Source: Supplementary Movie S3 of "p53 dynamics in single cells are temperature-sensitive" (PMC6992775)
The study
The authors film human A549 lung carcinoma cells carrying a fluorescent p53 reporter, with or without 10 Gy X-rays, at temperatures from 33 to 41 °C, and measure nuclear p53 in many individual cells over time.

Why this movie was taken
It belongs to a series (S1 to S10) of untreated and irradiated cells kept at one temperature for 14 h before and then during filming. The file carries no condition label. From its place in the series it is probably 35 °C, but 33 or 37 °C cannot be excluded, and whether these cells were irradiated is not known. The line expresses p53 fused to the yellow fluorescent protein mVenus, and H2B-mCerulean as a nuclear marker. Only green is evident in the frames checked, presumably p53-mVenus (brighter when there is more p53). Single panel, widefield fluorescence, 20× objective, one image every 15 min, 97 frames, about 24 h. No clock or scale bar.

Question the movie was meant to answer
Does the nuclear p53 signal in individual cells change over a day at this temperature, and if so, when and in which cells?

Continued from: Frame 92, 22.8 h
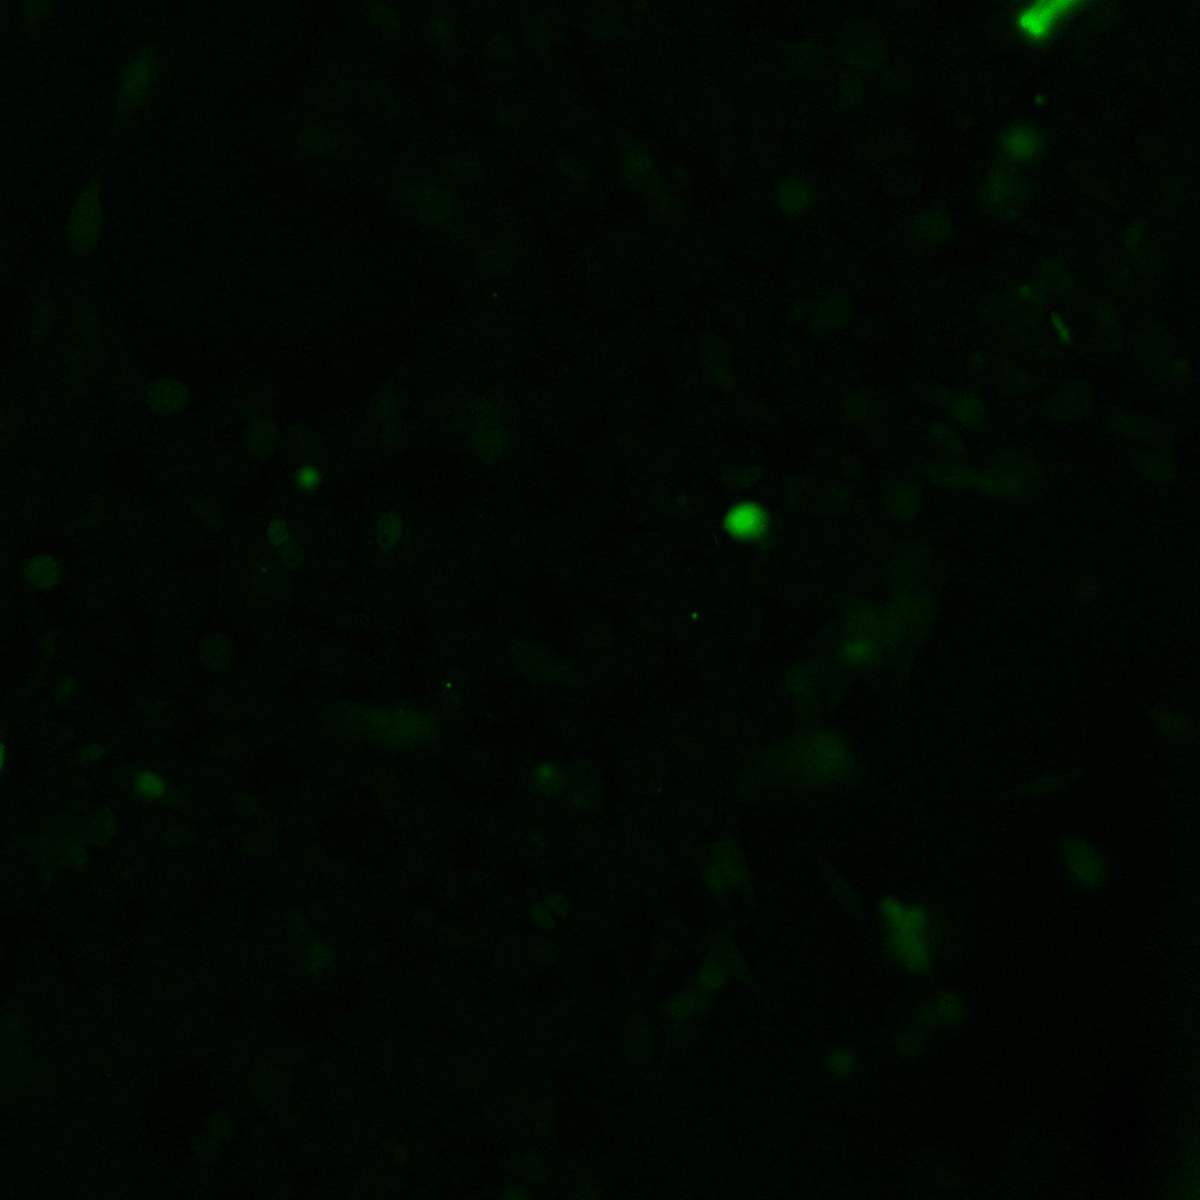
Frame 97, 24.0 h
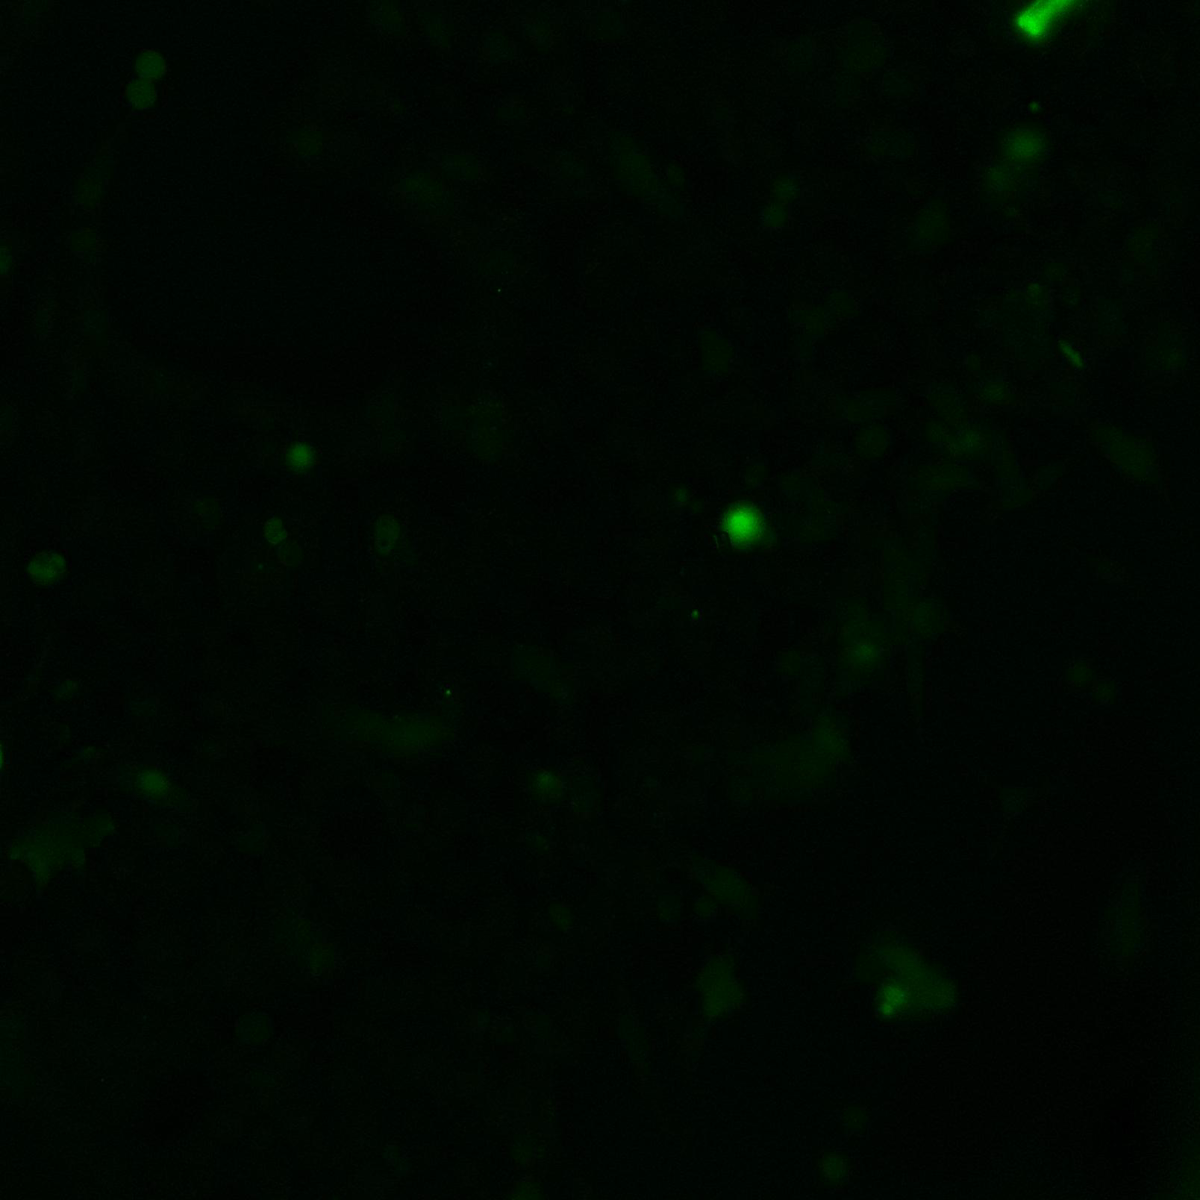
The colony ends the day still dividing, with no shared nuclear p53 rise. The round cell near the top is a pair by 23.5 h, confirming suspected mitosis. Beside the upper cell-free area, an elongated cell becomes oval by 23.8 h and two touching round bodies by 24.0 h, probably new daughters. Divisions throughout the day fit unirradiated cells best, though the condition remains unproven.

Three nuclei still change on their own. The small two-lobed nucleus beside the touching pair continues its rise to the last frame. The left-border nucleus gains almost half its total signal between 22.0 and 24.0 h, ending a slow climb of many hours; it is now round with bright clumps, so p53 accumulation and early death are both possible. The compact lower-left nucleus is falling again after its high near 21.8 h. Because most nuclei are barely visible, small pulses could have been missed elsewhere.

In the open space, one oval cell stretches into a faint streak, while the nearby spindle shortens by 23.2 h. The cluster moves farther out and shows two small bright bodies, perhaps compact cells or fragments. At lower left, a spiky cell brightens across its whole area, so this is not evidence of nuclear p53 induction.

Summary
These A549 cells balance p53 synthesis against MDM2-driven destruction, and p53-mVenus reports the result. In most nuclei the protein stays close to background from 0 to 24 h, so destruction probably keeps pace with synthesis. A few nuclei differ. The large nucleus at the left margin stays bright until it has mostly slipped from view by about 20 h. A lobed nuclear pair rises almost threefold by 6.5 h and is back at its starting level by 11.5 h, while the multinucleate cluster beside it halves its signal by about 4 h. A small oval nucleus near the middle rises and falls between 11 and 16 h.

Meanwhile the population keeps cycling. Cells round up and form daughter pairs throughout, including 0.5-1.0 h, 4.8-5.8 h, 7.5-8.5 h, 14.5 h, 16.2-17.5 h, 19.0-19.8 h, 21.8 h and 23.5-24.0 h, with no lasting arrest or lull. Round cells glow because they are thick, and their daughters dim as they flatten. Edge cells migrate by stretching, releasing their rears and recoiling. One cell near the middle stayed round until about 2.8 h, re-spread with a beaded nucleus by 4 h and condensed into very bright beads, probably dying.

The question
The movie largely answers the question for this condition: there is no shared rise in nuclear p53 over the day, but a few single cells do change, each at its own time. The lobed pair shows the clearest single pulse. A compact lower-left nucleus swings two- to threefold with highs near 4.5, 9.8, 15.8 and 21.8 h, although focus may contribute. The left-border nucleus and a small two-lobed nucleus rise late. Small pulses could still hide in the faint nuclei. Movies S2 and S4 of the series look different: most nuclei brighten within about 2 h, and the brightest 1% of the field rises by about half in 4 h, whereas here it does not. With continued division, this makes untreated cells very likely. The temperature cannot be read from the frames, so its effect cannot be judged.

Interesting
First, unirradiated-looking cells pulse out of step. In other work p53 is often activated in pulses in proliferating cells without added damage (PMC3906995). The five- to six-hour spacing in the lower-left nucleus fits delayed feedback, but it is one cell; confidence is moderate. Normalising to H2B-mCerulean and blocking ATM would test it.

Second, p53 is high or changing in several cells with abnormal nuclei: the touching pair, the multinucleate cluster, the lobed pair and perhaps the marginal nucleus with its bright neighbour. Failed division may link them, since extra centrosomes stabilise p53 by MDM2 cleavage (PMC5287111). Confidence is low to moderate; centrosome counts, DNA content and a p21 reporter would test it.

Third, the total signal of the fragmented nucleus more than doubles between about 8 and 12 h and grows again after 20 h, so compaction alone does not explain its brightness. Reporter or autofluorescence may accumulate in the dying cell, and p53 need not be the cause. Caspase and membrane-integrity dyes, an unlabelled parental control and p53 knockdown would help.

